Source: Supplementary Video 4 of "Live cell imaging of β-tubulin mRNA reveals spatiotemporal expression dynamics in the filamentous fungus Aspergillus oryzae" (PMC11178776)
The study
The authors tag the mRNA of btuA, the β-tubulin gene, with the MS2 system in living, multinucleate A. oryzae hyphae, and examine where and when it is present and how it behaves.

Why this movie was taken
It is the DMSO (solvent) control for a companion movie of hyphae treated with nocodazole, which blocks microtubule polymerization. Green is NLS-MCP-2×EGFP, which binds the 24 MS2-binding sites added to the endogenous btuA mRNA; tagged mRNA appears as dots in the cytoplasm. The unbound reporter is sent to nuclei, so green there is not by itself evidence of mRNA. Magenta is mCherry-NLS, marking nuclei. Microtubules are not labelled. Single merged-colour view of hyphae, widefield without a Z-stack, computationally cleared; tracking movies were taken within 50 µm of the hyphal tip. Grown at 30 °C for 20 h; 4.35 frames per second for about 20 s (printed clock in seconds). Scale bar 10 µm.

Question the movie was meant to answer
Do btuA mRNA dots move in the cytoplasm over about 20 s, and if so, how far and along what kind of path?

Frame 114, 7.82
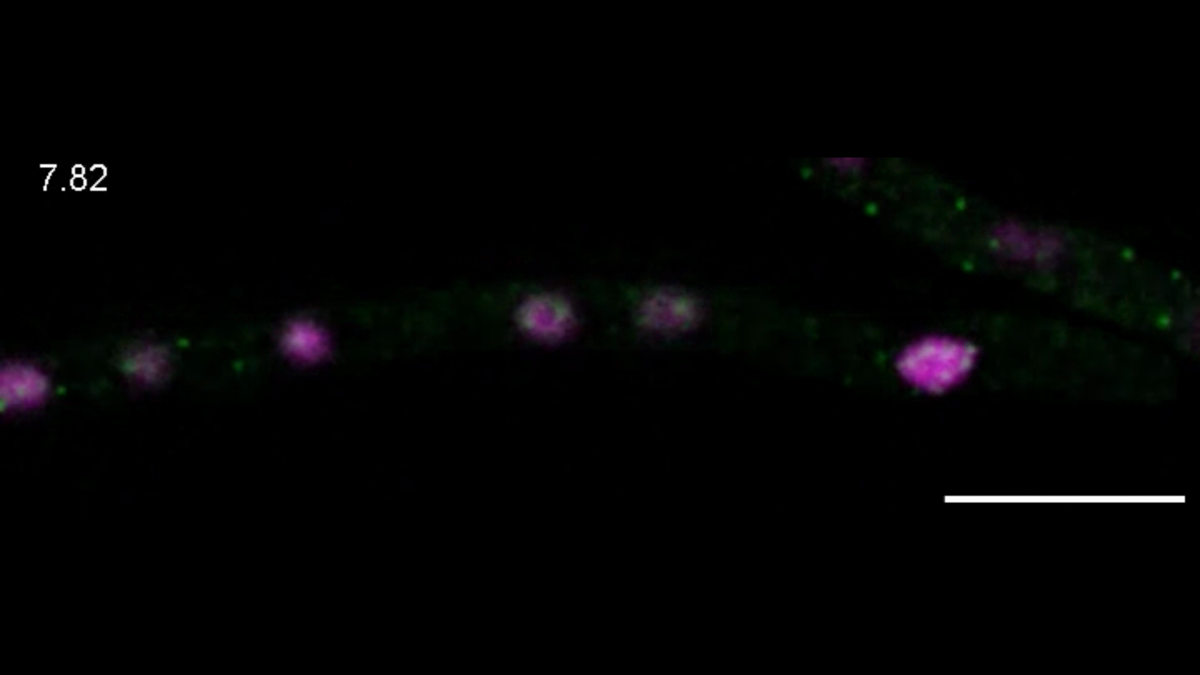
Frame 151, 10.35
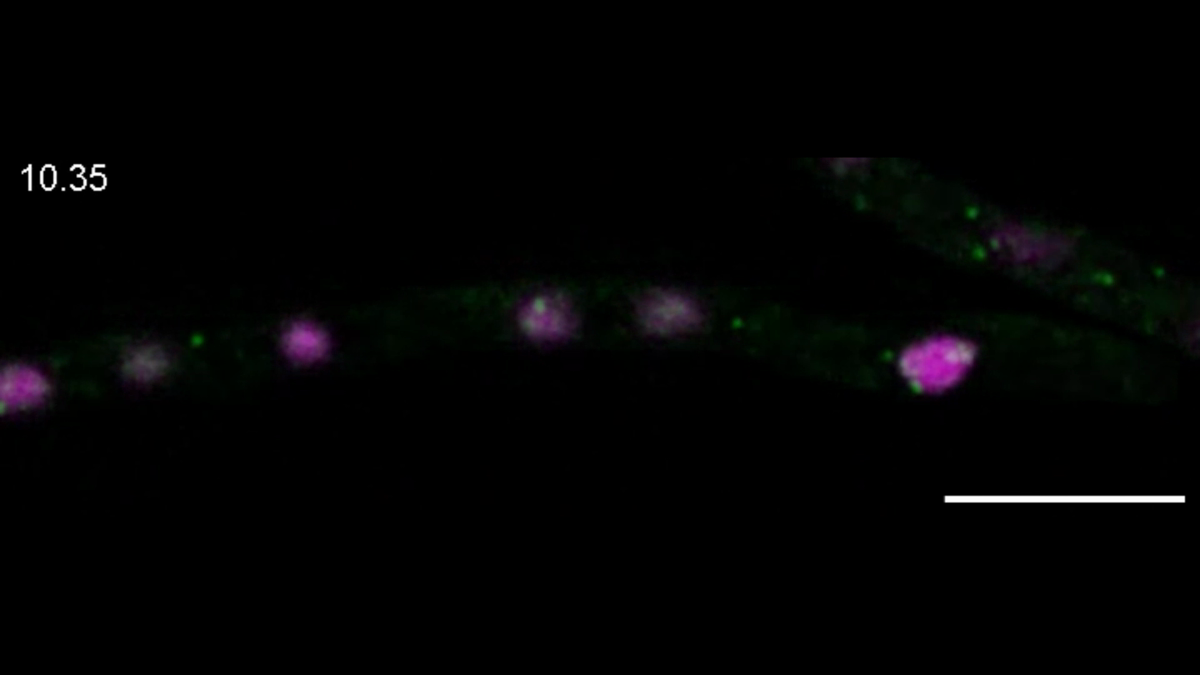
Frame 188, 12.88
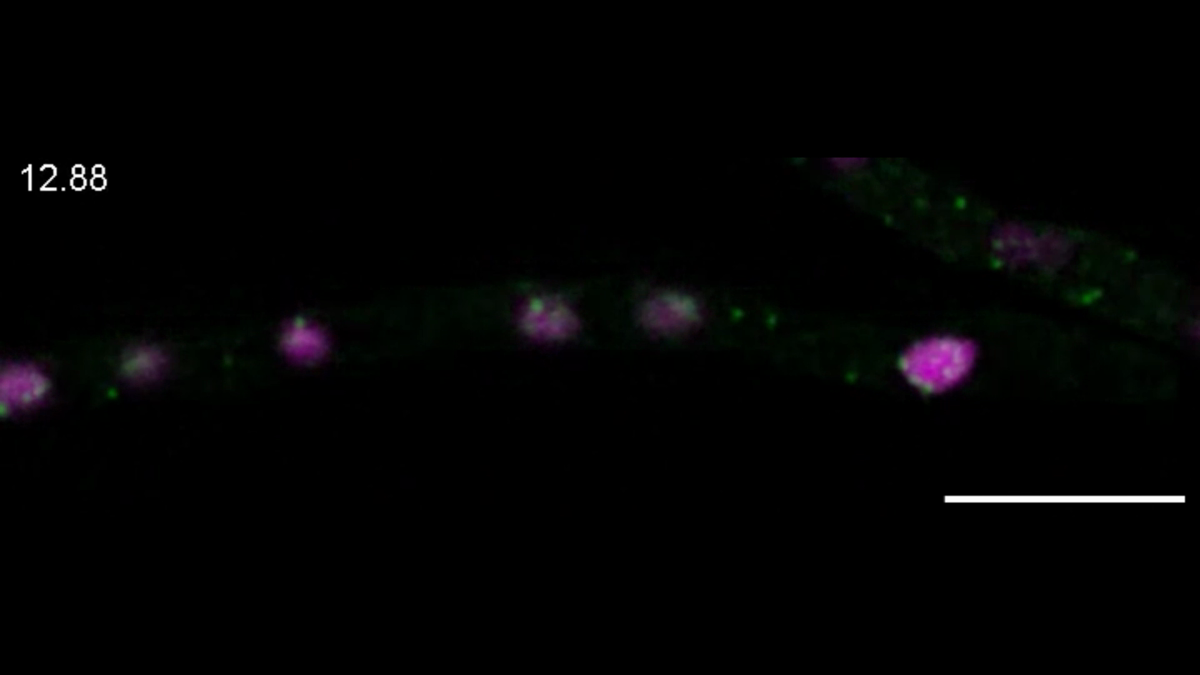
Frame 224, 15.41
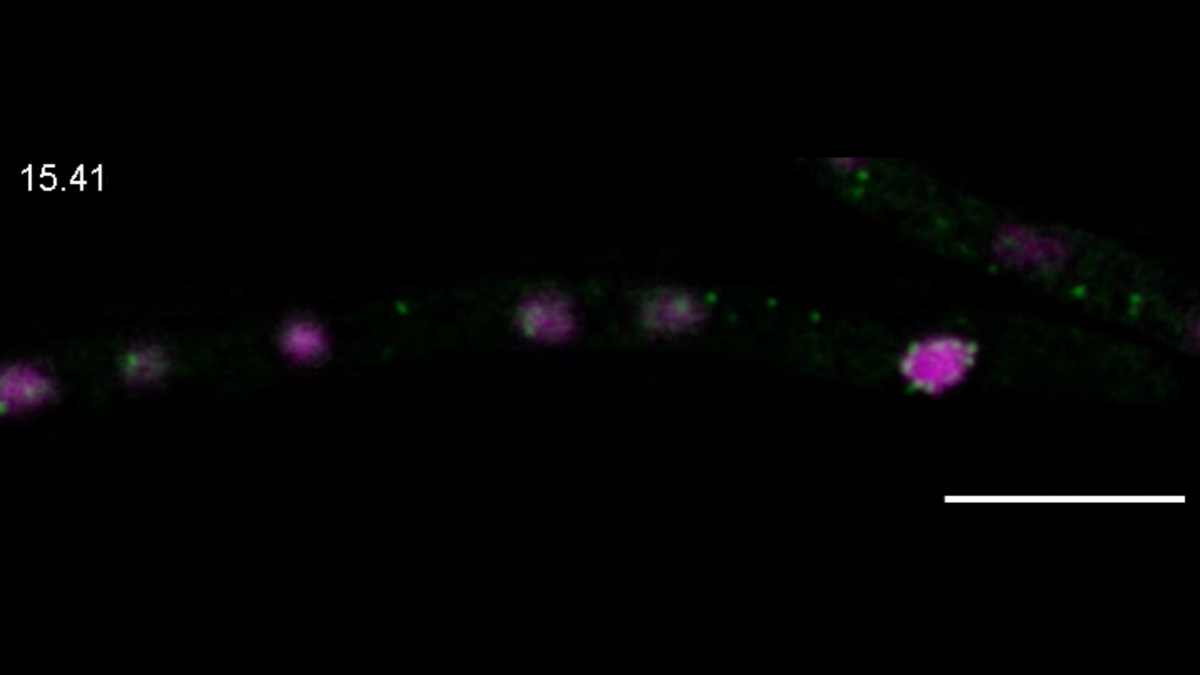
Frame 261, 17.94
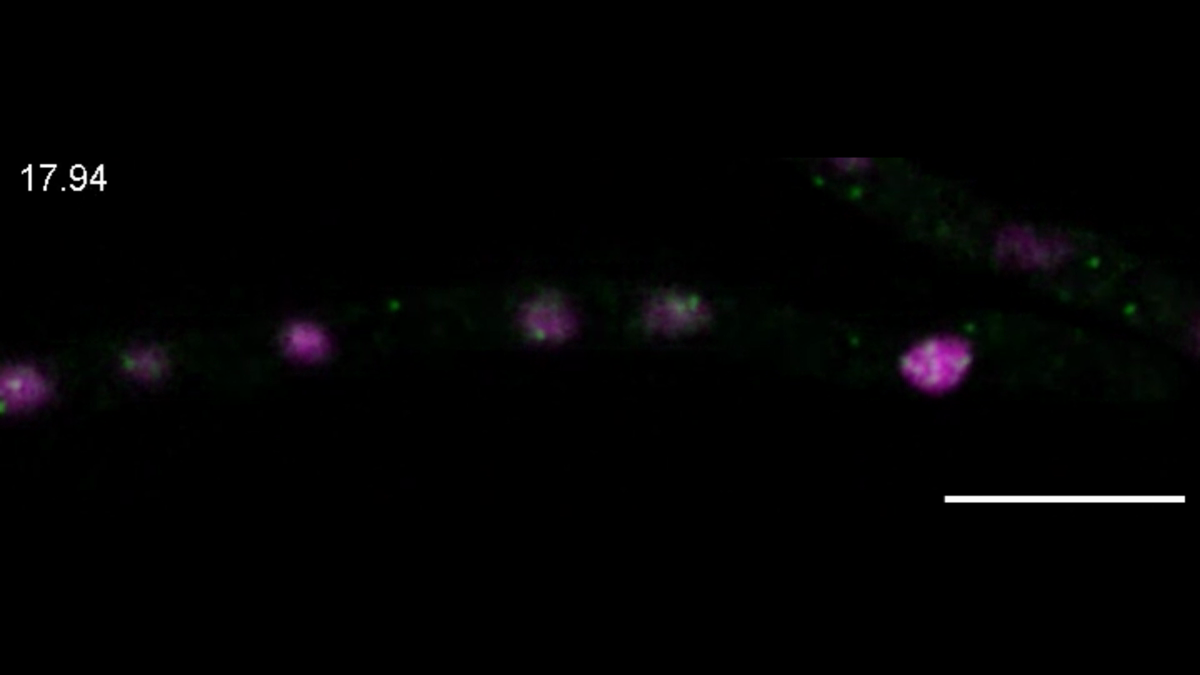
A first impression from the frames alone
One btuA mRNA particle switches abruptly from wandering to a long tipward run that passes a nucleus. Seen: after several seconds of short back-and-forth steps, the particle moves tipward for almost 5 s, covers nearly 9 µm at about 1.8 µm/s and passes along the margin of an intervening nucleus. Neighbouring particles and nuclei do not move with it. Known: fungal early endosomes move on microtubules at micrometres per second, and in Ustilago they carry mRNAs. Inference: this tubulin transcript was picked up by a motor or hitchhiked on a vesicle. If so, mRNA made near one nucleus can be delivered into the territory of another, and a tubulin mRNA may travel on the polymer made from its own product. It is a single event.

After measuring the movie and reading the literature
One tubulin mRNA dot's long tipward run confirmed
One β-tubulin mRNA dot wanders for seconds, then runs about 8.8 µm towards the hyphal tip along the edge of a nucleus and settles down again; this single event is real, and the paper itself already traces it as its example of motor-like movement.

What cannot be shown comes first. Neither this movie nor its companion identifies the carrier, the track or the mRNA's nucleus of origin, and there is one run: 1 of 92 automatic tracks under DMSO, against 0 of 84 under nocodazole. That difference is what chance would often give, so the movie pair does not establish microtubule dependence, although runs planted in the nocodazole movie were recovered 17 times in 20.

The event itself is as the first reader described. Between 3.5 and 10.6 s a green dot ahead of the second nucleus steps back and forth (straightness 0.25), with only a weak tipward drift. It then travels tipward for 4.8 s, 8.8 µm net over a 9.1 µm path, all 21 steps forward, at 1.8 µm/s, skirting the upper edge of the next nucleus in projection. It stops at 15.4 s and wanders to the end. A fit free to choose its breakpoints found these two moments.

The dot is detected in all 22 images of the run and its brightness declines without a jump. Once, another dot of half its brightness comes within 0.9 µm, and stays behind. Nuclei move less than 0.1 µm, no other dot goes beyond 1.8 µm, and simulated diffusion with the dot's own non-run steps never produced the run. Joined paths, drift and chance are poor explanations.

Directed transport in this one case is therefore about 95% likely. That a microtubule was the track is an inference, about 80%, resting on the paper's 300 tracks per condition: maxima of 10.5 and 2.28 µm, but medians of only 0.786 and 0.696 µm, and its maximum may be this very dot. Actin-based transport was not tested. Endosome motility in A. oryzae is nocodazole-sensitive too, so even a clear nocodazole effect would not tell hitchhiking from a direct adaptor. Delivery into another nucleus's territory is a description of the route, not a demonstrated function.

None of this is new. Fig. 4A draws this track in this hypha and Fig. 4B follows this dot with arrowheads, on a clock about 2.8 s behind the movie's. The authors call it linear motility 'likely via a motor protein' and say such runs are uncommon. Figs. 2, 3 and 5 and the supplementary legends add no other run. A few directed, nocodazole-sensitive MS2 tracks among many diffusive ones are known in mammalian cells, and mRNA at endosome speed in Ustilago. What is left is the speed and switch times of one dot.

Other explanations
1. Path joined from two dots: detected 22 of 22 images, one moment of ambiguity; about 2%.
2. Free diffusion: simulation and step-resampling; under 1%.
3. Flow or drift: nuclei at most 0.07 µm, no other dot beyond 1.76 µm; about 2%. A very local stream is not excluded.
4. Actin/myosin transport: no test in the movie or in the parts of the paper read (no actin drug); about 10-15%, opposed mainly by the paper's nocodazole data.
5. Endosome hitchhiking, a sub-case of microtubule transport: plausible from A. oryzae endosome motility and Ustilago mRNA; 0 of 1 runs has a carrier label. Perhaps one in three.
6. Delivery to another nucleus's territory, or a feedback through the mRNA's own product: 1 dot passes 1 nucleus; its nucleus of origin and translation are untested.

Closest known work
Nearest, opened: PMC11178776, the source: same dot, same track, same motor reading. Left as new: only the speed, step statistics and switch times. It cites long-distance kinesin-dependent glaA mRNA movement in A. oryzae (ref. 34, not found in search) and in-vitro kinesin transport of mouse β-tubulin mRNA (ref. 39, not opened).
PMC8594469 (opened): MS2 mRNAs in mammalian cells; 3-6% long directed tracks, absent with nocodazole, the rest diffusive; 2.6 µm/s with KIF1C. Same behaviour, different mRNA and cell.
PMC4466420 (opened): Ustilago septin mRNA moving at endosome speed; carrier shown there.
PMC5693997 (opened): A. oryzae endosome motility, nocodazole-sensitive and Hok1-dependent; no mRNA followed in the passages read.
PMC10688622 (search abstract only): review of mRNA hitchhiking.

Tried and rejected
Withdrawn: my earlier statement that the absence of runs under nocodazole was informative. The tracker could have found runs there (17 of 20 planted runs recovered, 3 missed), but 1 of 92 against 0 of 84 tracks is no difference.
Searched for further runs with looser linking (1.2, 1.6 µm per image): all 14 straight windows in the DMSO movie belong to one track, the reported one; 0 under nocodazole.
One nocodazole track gave 3.48 µm at one threshold, above the paper's 2.28 µm; its straightness is 0.28, so wandering or linking error.
Track totals of a check for the DMSO movie (121, 101) include the printed clock; those of a check (92, 72) are used.
The run's largest step (0.75-0.77 µm) is just under the paper's 0.8 µm link limit, so its settings would cut runs above about 3.5 µm/s; I found none.

